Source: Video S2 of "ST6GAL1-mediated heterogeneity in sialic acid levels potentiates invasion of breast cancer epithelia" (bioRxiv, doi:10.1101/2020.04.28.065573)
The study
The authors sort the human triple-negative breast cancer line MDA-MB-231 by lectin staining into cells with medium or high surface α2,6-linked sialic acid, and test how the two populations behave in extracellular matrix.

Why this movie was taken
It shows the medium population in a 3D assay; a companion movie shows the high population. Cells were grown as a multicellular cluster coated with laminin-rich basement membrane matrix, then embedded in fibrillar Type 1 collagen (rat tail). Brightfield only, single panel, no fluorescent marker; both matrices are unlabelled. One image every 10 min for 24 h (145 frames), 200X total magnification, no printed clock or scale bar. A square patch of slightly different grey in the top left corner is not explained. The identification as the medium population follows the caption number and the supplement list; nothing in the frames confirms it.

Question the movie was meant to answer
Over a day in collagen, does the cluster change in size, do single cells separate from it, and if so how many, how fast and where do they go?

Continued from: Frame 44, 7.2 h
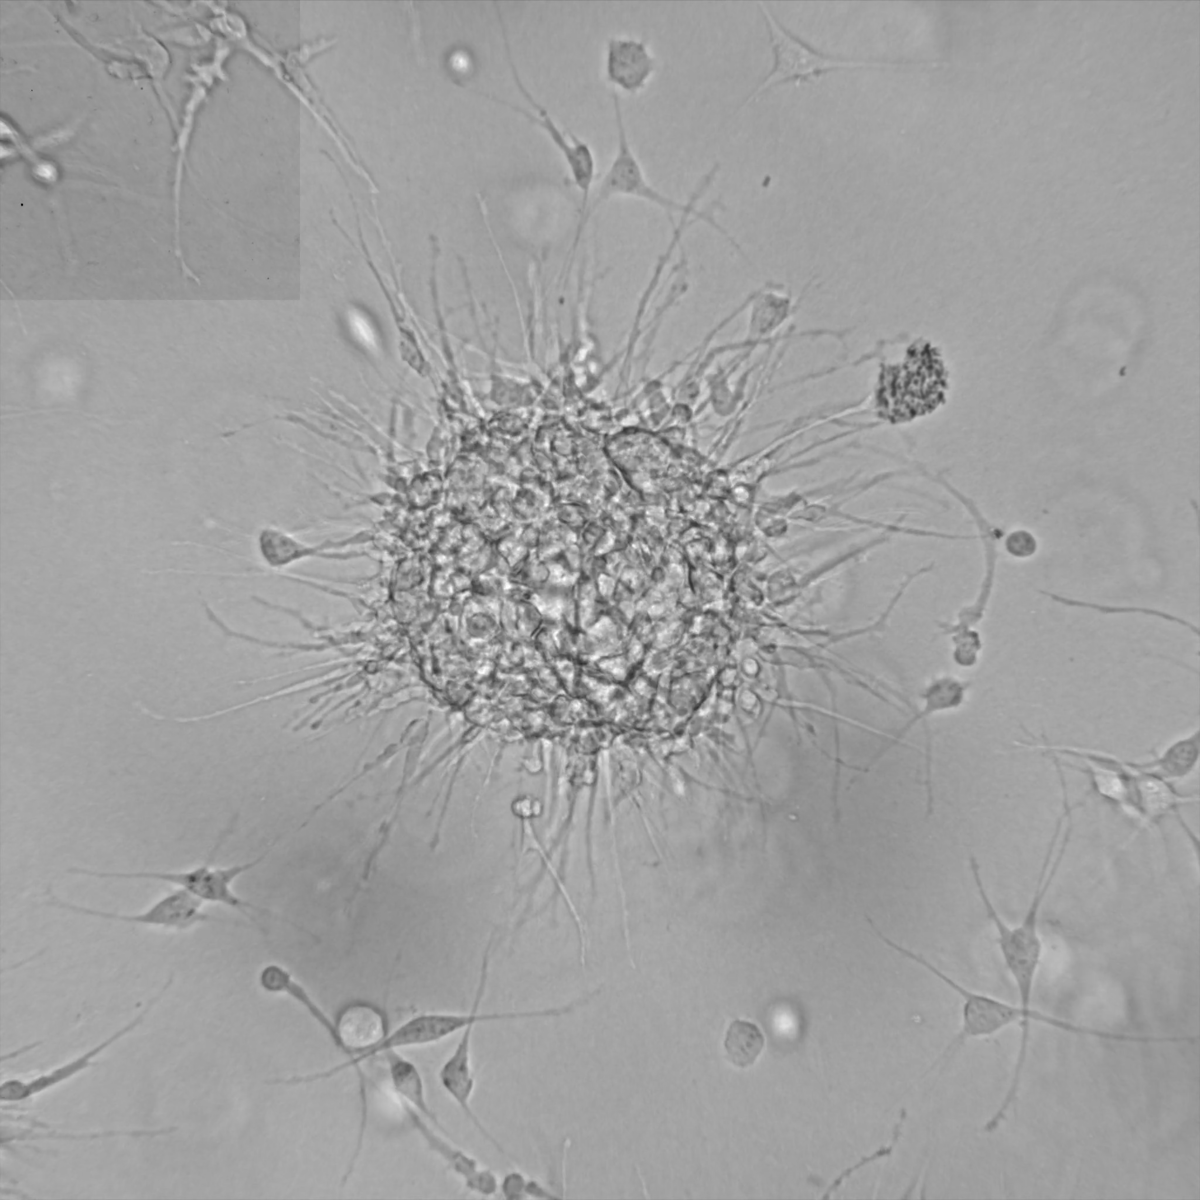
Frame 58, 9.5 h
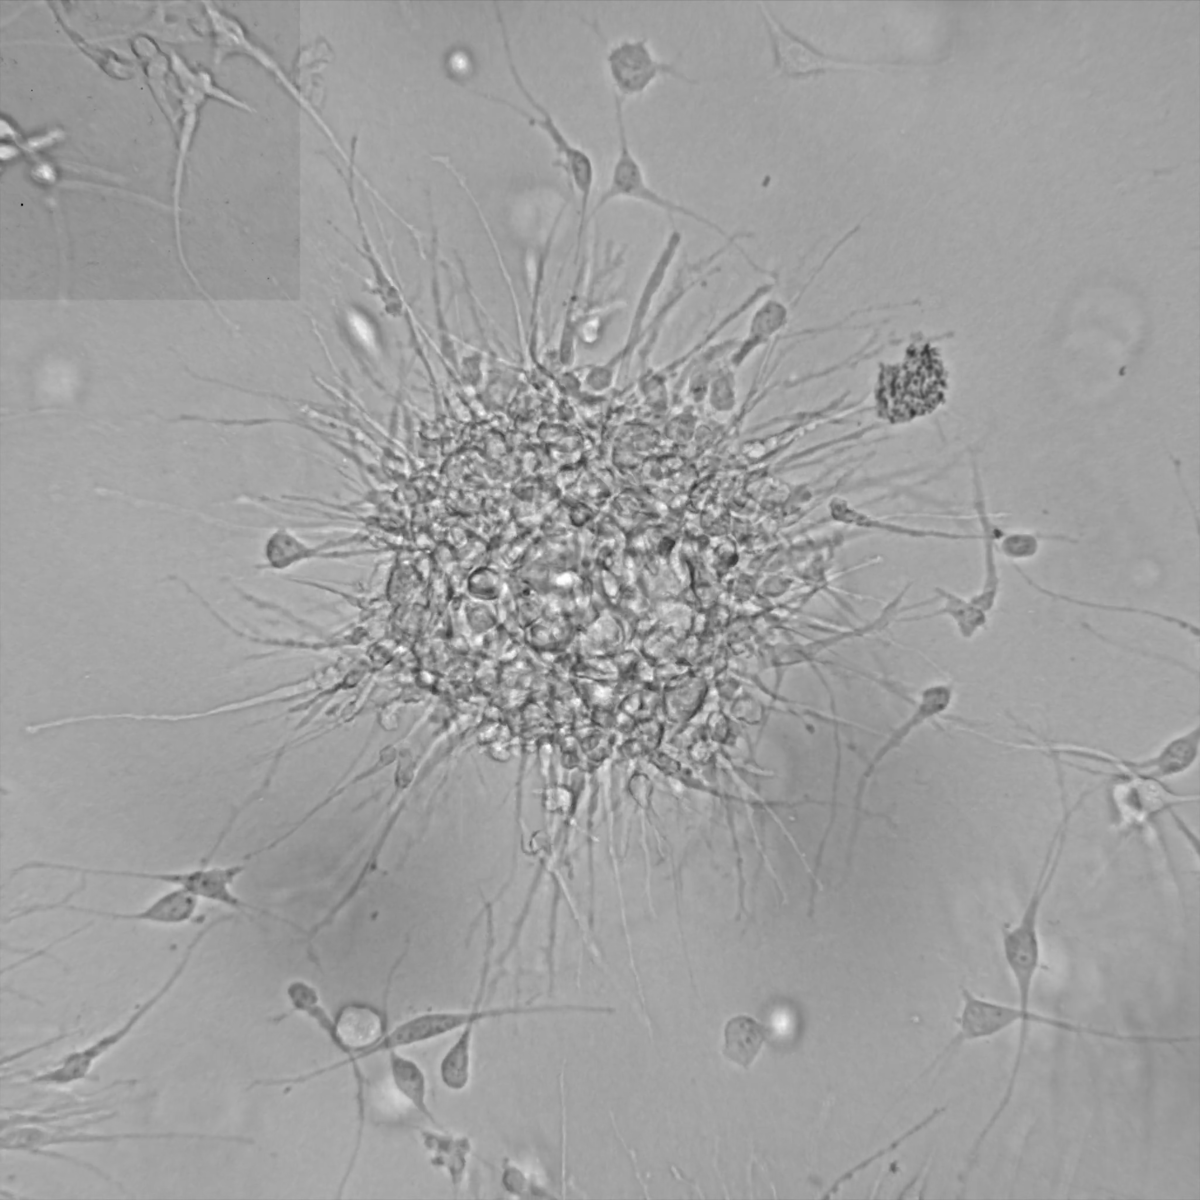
Cell-body movement is spreading around the cluster but is uneven. On the right margin, one cell draws its body outward by about a cell diameter, mostly before 8.3 h, along a long process reaching toward the lone cells. It now stands just clear of the margin, though a trailing link cannot be excluded. The upper left body advances well over another cell length. The upper right one hardly moves and sits rounded just outside the margin, perhaps held by rear adhesion or tight matrix; the thick process near it belongs to the lone cell farther out. The earlier first-leaver candidate below the cluster moves out by more than a body width, but it sits where several strands meet and has turned lumpy, so it is clear of the margin yet probably still linked.

The cluster widens by roughly a tenth, mainly on the right, and its edge loosens, which fits surface cells moving out better than division. On the lower left, one protrusion grows to nearly the cluster's width.

Most lone cells stay put, but one at far lower left moves more than two body widths behind its leading process, showing that this gel is passable.

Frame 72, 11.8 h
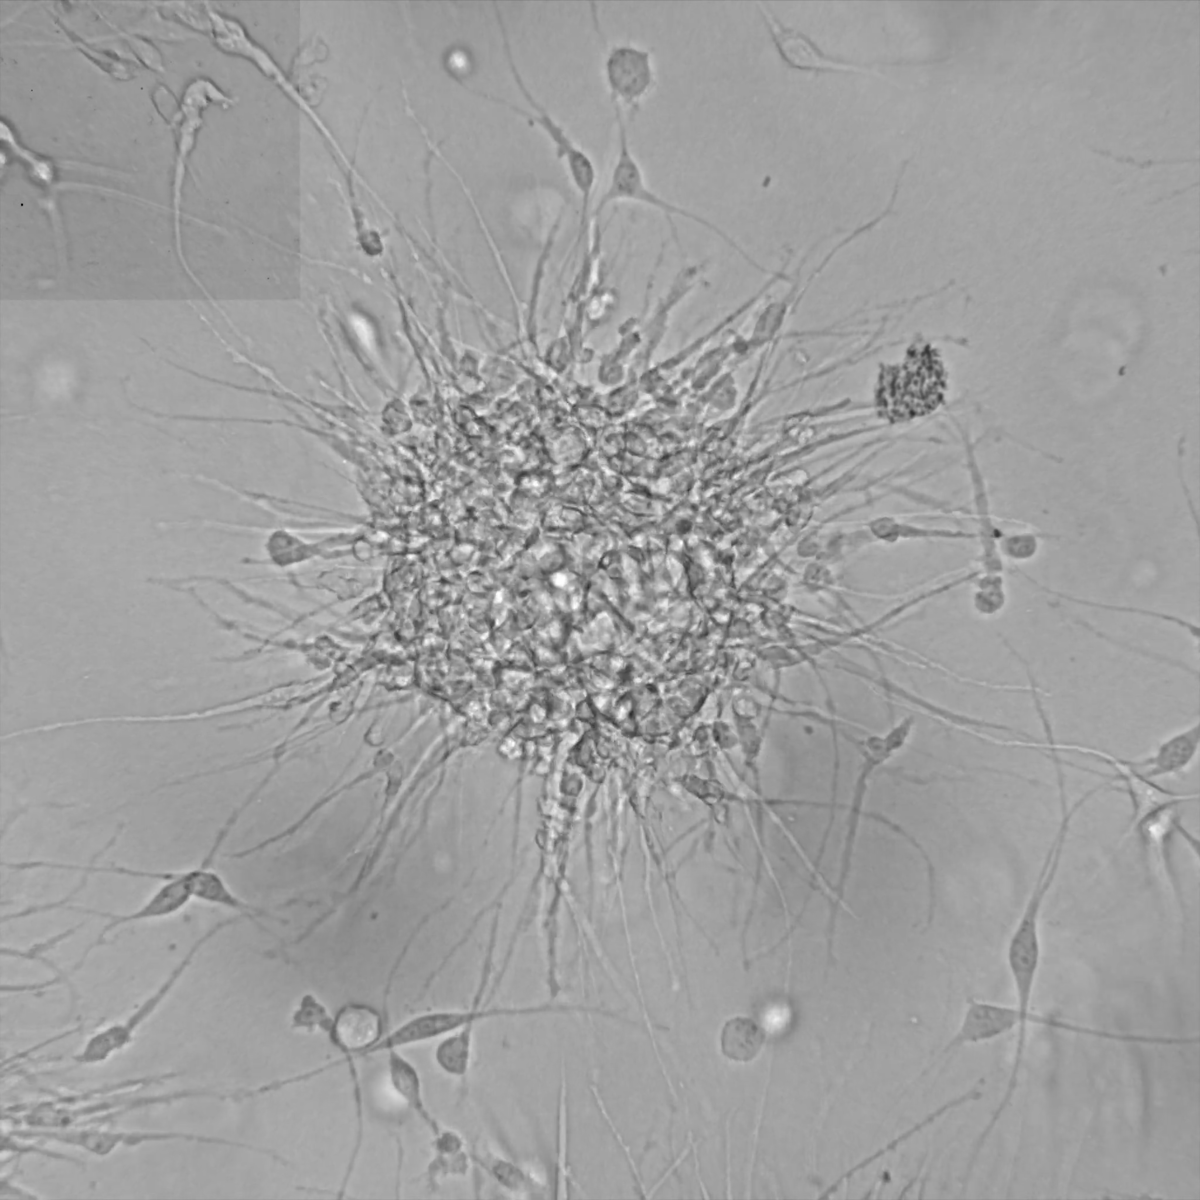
The first convincing departures are under way, and they are few. On the upper left, the advancing cell pulls its now compact body outward about two more body lengths in 2.3 h, well beyond the margin. The right-margin cell moves another one to two lengths, opening a gap behind it. Both follow long processes reaching toward lone cells, so shared collagen tracks or cell contact may guide them. I count two probable leavers, though fine trailing links remain possible. On the lower left, a third body has started more quietly: it slides more than a body width out along the longest protrusion, still trailing strands to the margin.

Elsewhere the cells come out still attached. Below the cluster, bodies line up in a strand continuous with the margin and reach the earlier first-leaver candidate, probably as followers using a widened path, so that cell is not yet separate. The upper right body stays put, and a thick protrusion at the top shortens and turns beaded, so some attempts stall. The cluster hardly widens.

One lone cell to the right shifts mostly between 10.3 and 10.7 h, then slows, consistent with a nucleus slipping through a tight pore.

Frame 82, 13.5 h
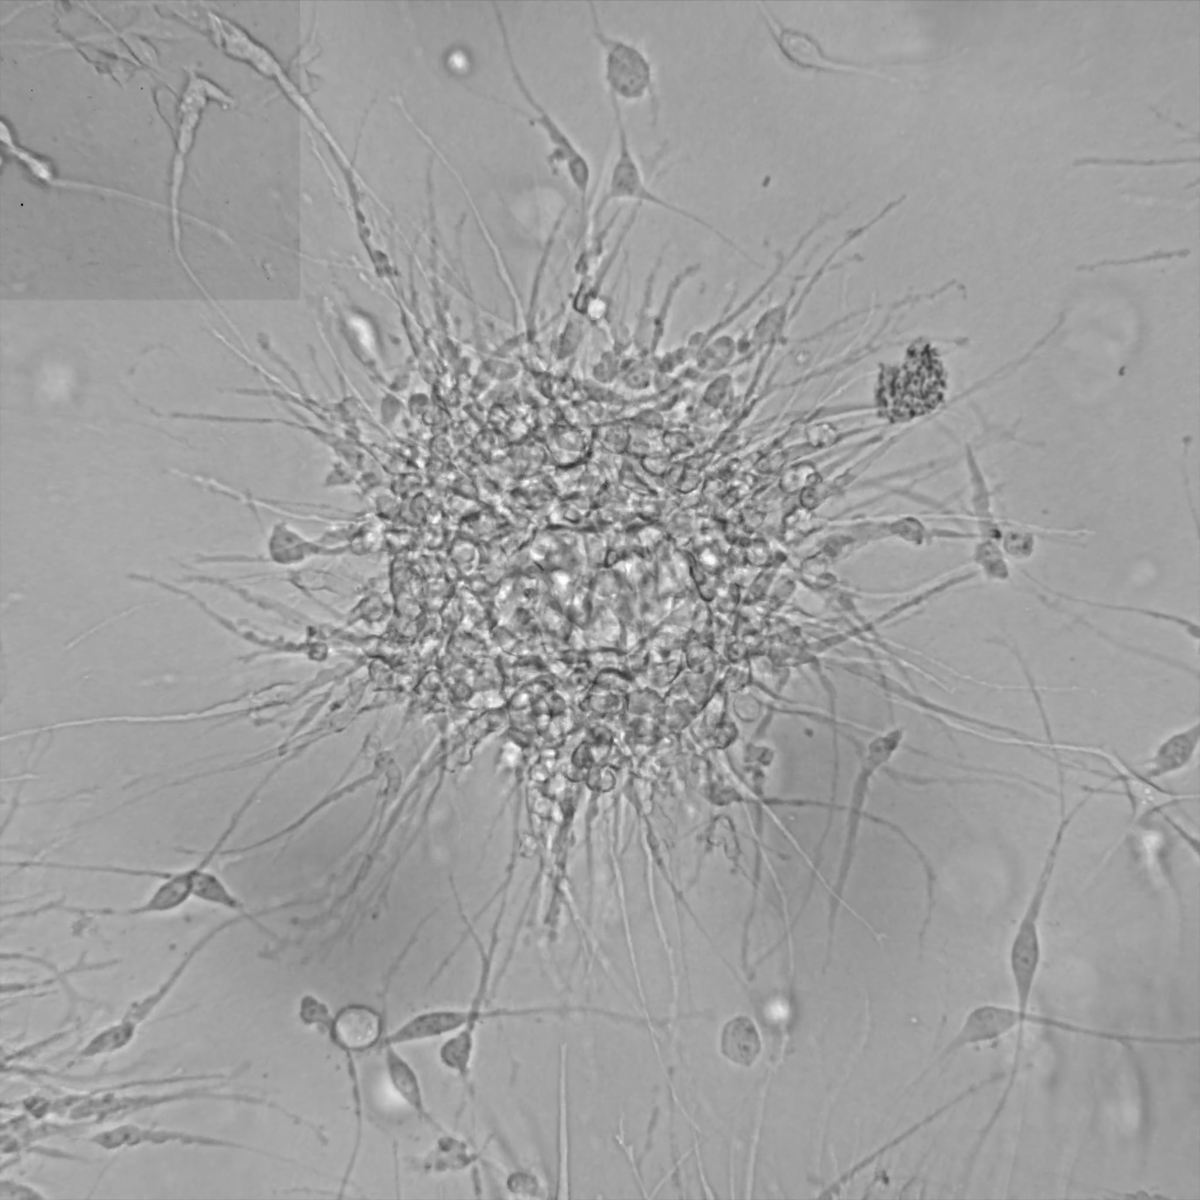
Outward migration is stalling at some places while loosening spreads around the margin. The upper left leaver stops advancing: its body hovers, then slips back about one body width toward the cluster and turns beaded. A rear link or recoiling matrix could pull it back, so its departure looks less secure than I said at 11.8 h. The right-margin cell gains about one more body length, but a thick tail or follower now fills most of the gap behind it. I see no new clear leaver, and at most two probable ones remain.

More bodies stand out individually along the upper and left margin, and two at the lower right shift outward by roughly a cell diameter. This fits weak cell-cell adhesion giving way to pull from the protrusions, although a change of focus also sharpens the outlines. The cluster hardly widens. The strand below seems to shorten at its tip, so that path may be stalling too.

One lone cell on the right moves quickly toward its neighbour before about 12.2 h, then slows; most others stay put.

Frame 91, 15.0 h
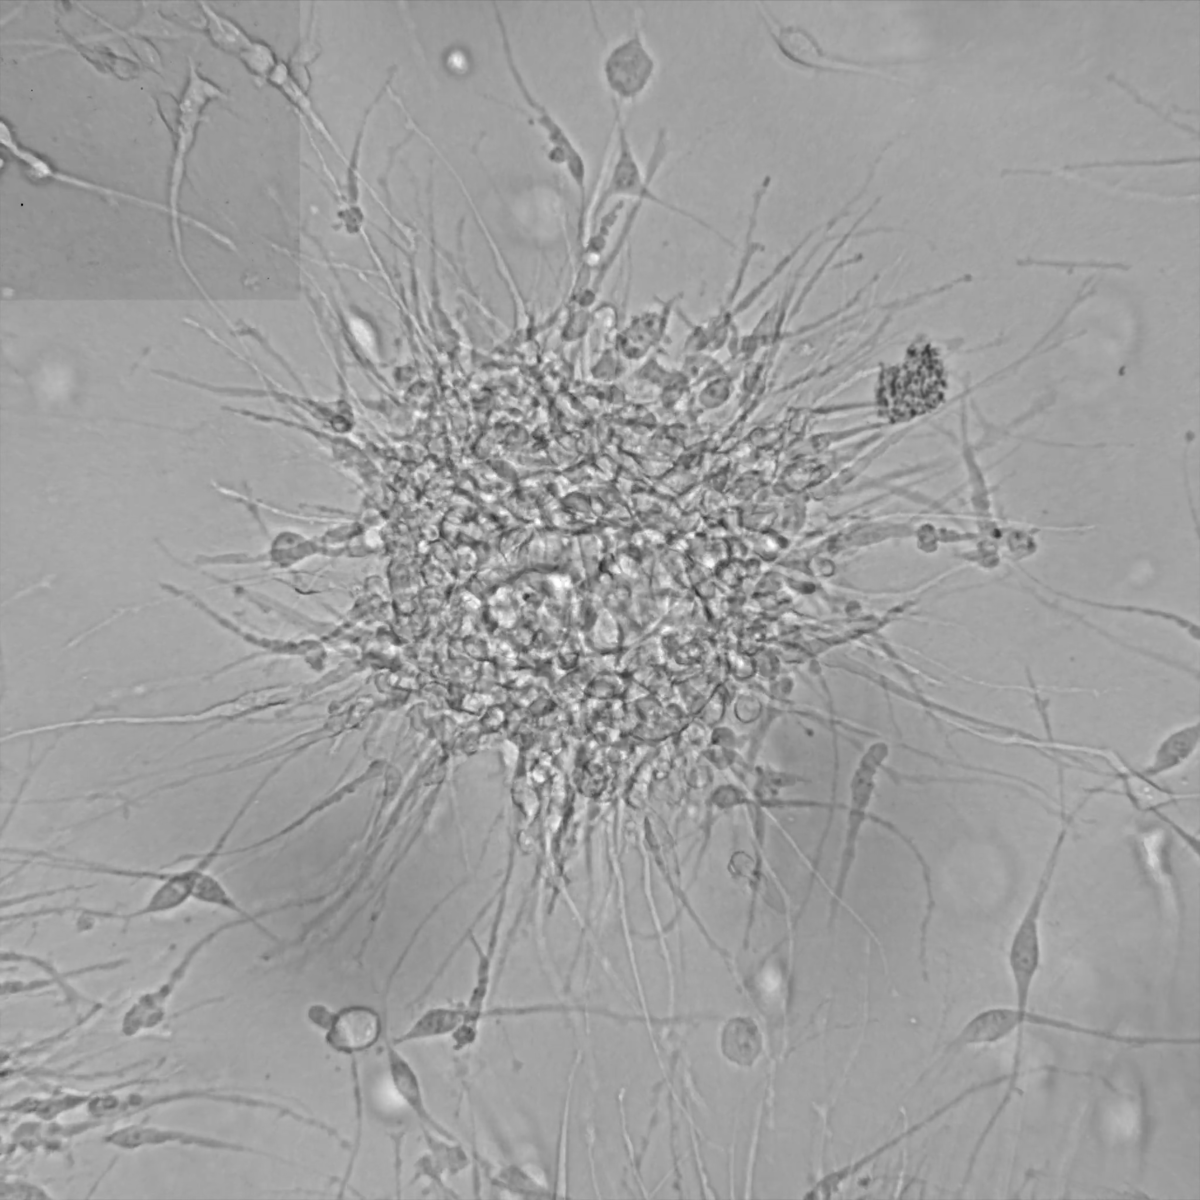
The cluster is still loosening, and cells that start out tend to pause, reverse or turn. The upper left cell makes good its slip: between about 13.7 and 14.2 h its small lumpy body moves outward by nearly two body widths, past where it stood at 11.8 h, with its main process pointing more toward the top. At the same time the neighbouring lone cell rounds up and divides by 14.5 h, giving up the thick process that ran to the leaver. That process was therefore mostly the lone cell's own, so my view of it as the leaver's leading process was probably wrong. The two cells shared one track, and losing that contact may have let the leaver turn.

The right-margin cell inches forward and turns beaded near two lone cells, with a thick tail or follower behind, so the count stays at two probable leavers.

Along the top, bodies spread apart with gaps between them. A body emerges at the upper left margin by about 14.3 h, then pauses. The lower strand's tip keeps shortening, supporting a stalled path. One lone cell at lower left moves about a body length toward the cluster along its process, so some lone cells do follow that direction.

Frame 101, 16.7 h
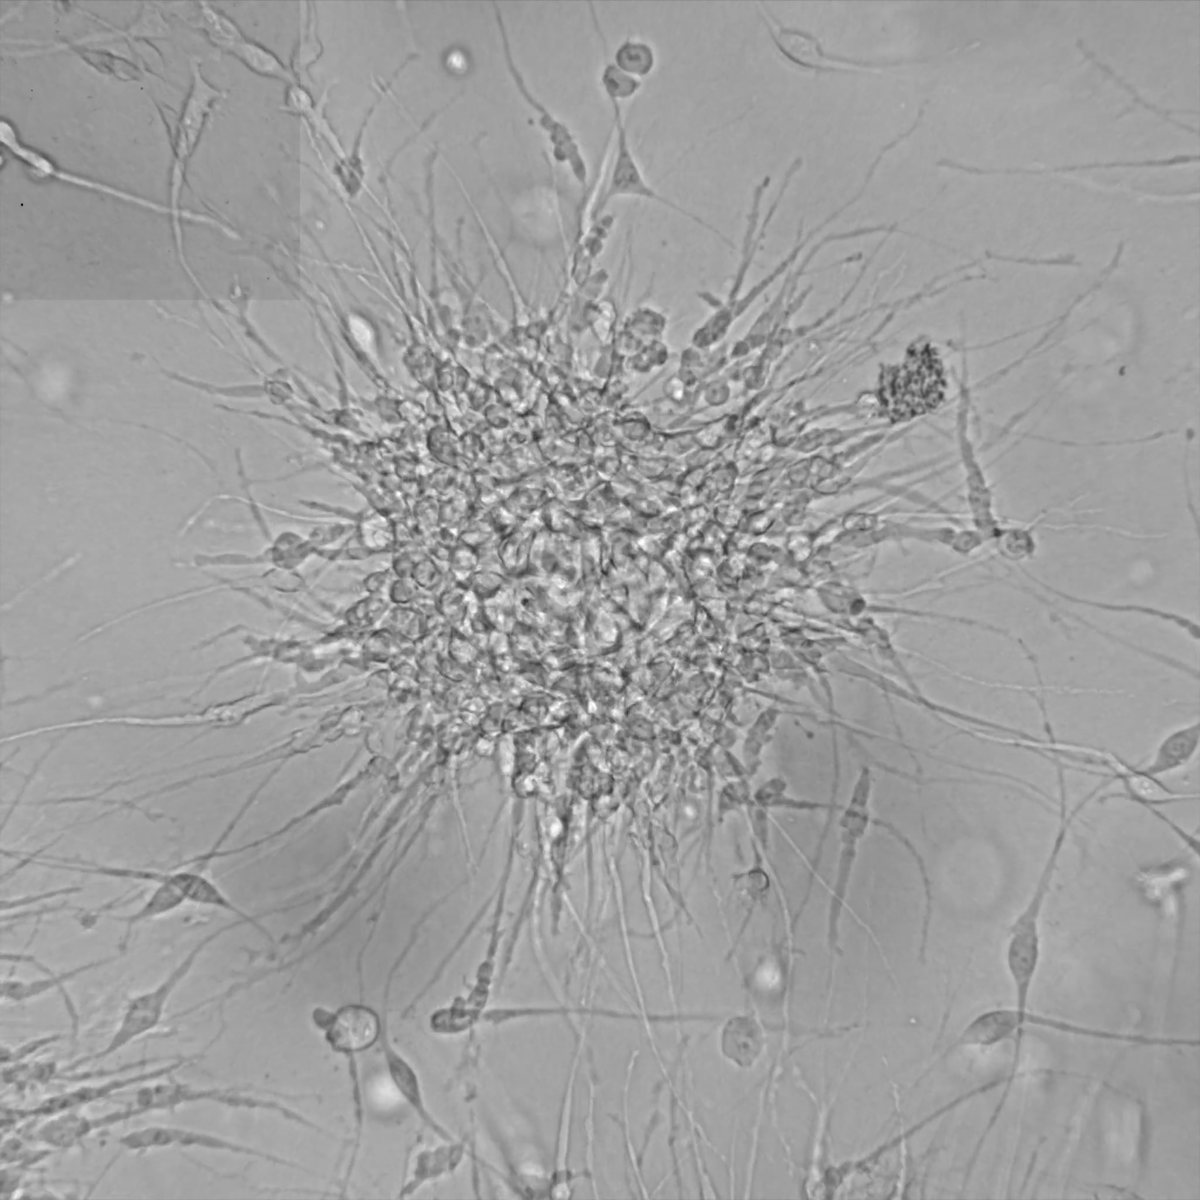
Outward migration resumes at a few places, in short steps between pauses. The upper left leaver sits still until about 15.8 h, then moves outward by about one body length, so its earlier stall was not permanent. A second body appears on the upper left margin beside the paused one at about 15.2 h, moves outward by nearly two body widths by 15.8 h and stops again, while the paused body stays behind. It is a third candidate leaver, though strands may still tie it to the cluster. On the lower left, the body on the longest protrusion gains more than a body width and now stands over four body widths from the margin, making it a fourth candidate that creeps rather than jumps. Short steps fit a nucleus slipping through a tight pore once contraction builds up. The right-margin cell inches up to the lone cells, still with a thick tail or follower.

At the lower right, one body shifts outward by about its own width, while bodies in the bottom strand draw back, supporting a stalled path.

Above the cluster, a lone cell is fully round by 16.2 h, separates its chromosomes at 16.5 h and is two cells by 16.7 h, so division also adds to the single cells in the gel. A lumpy top-margin cell becomes multi-lobed, either dividing or blebbing.

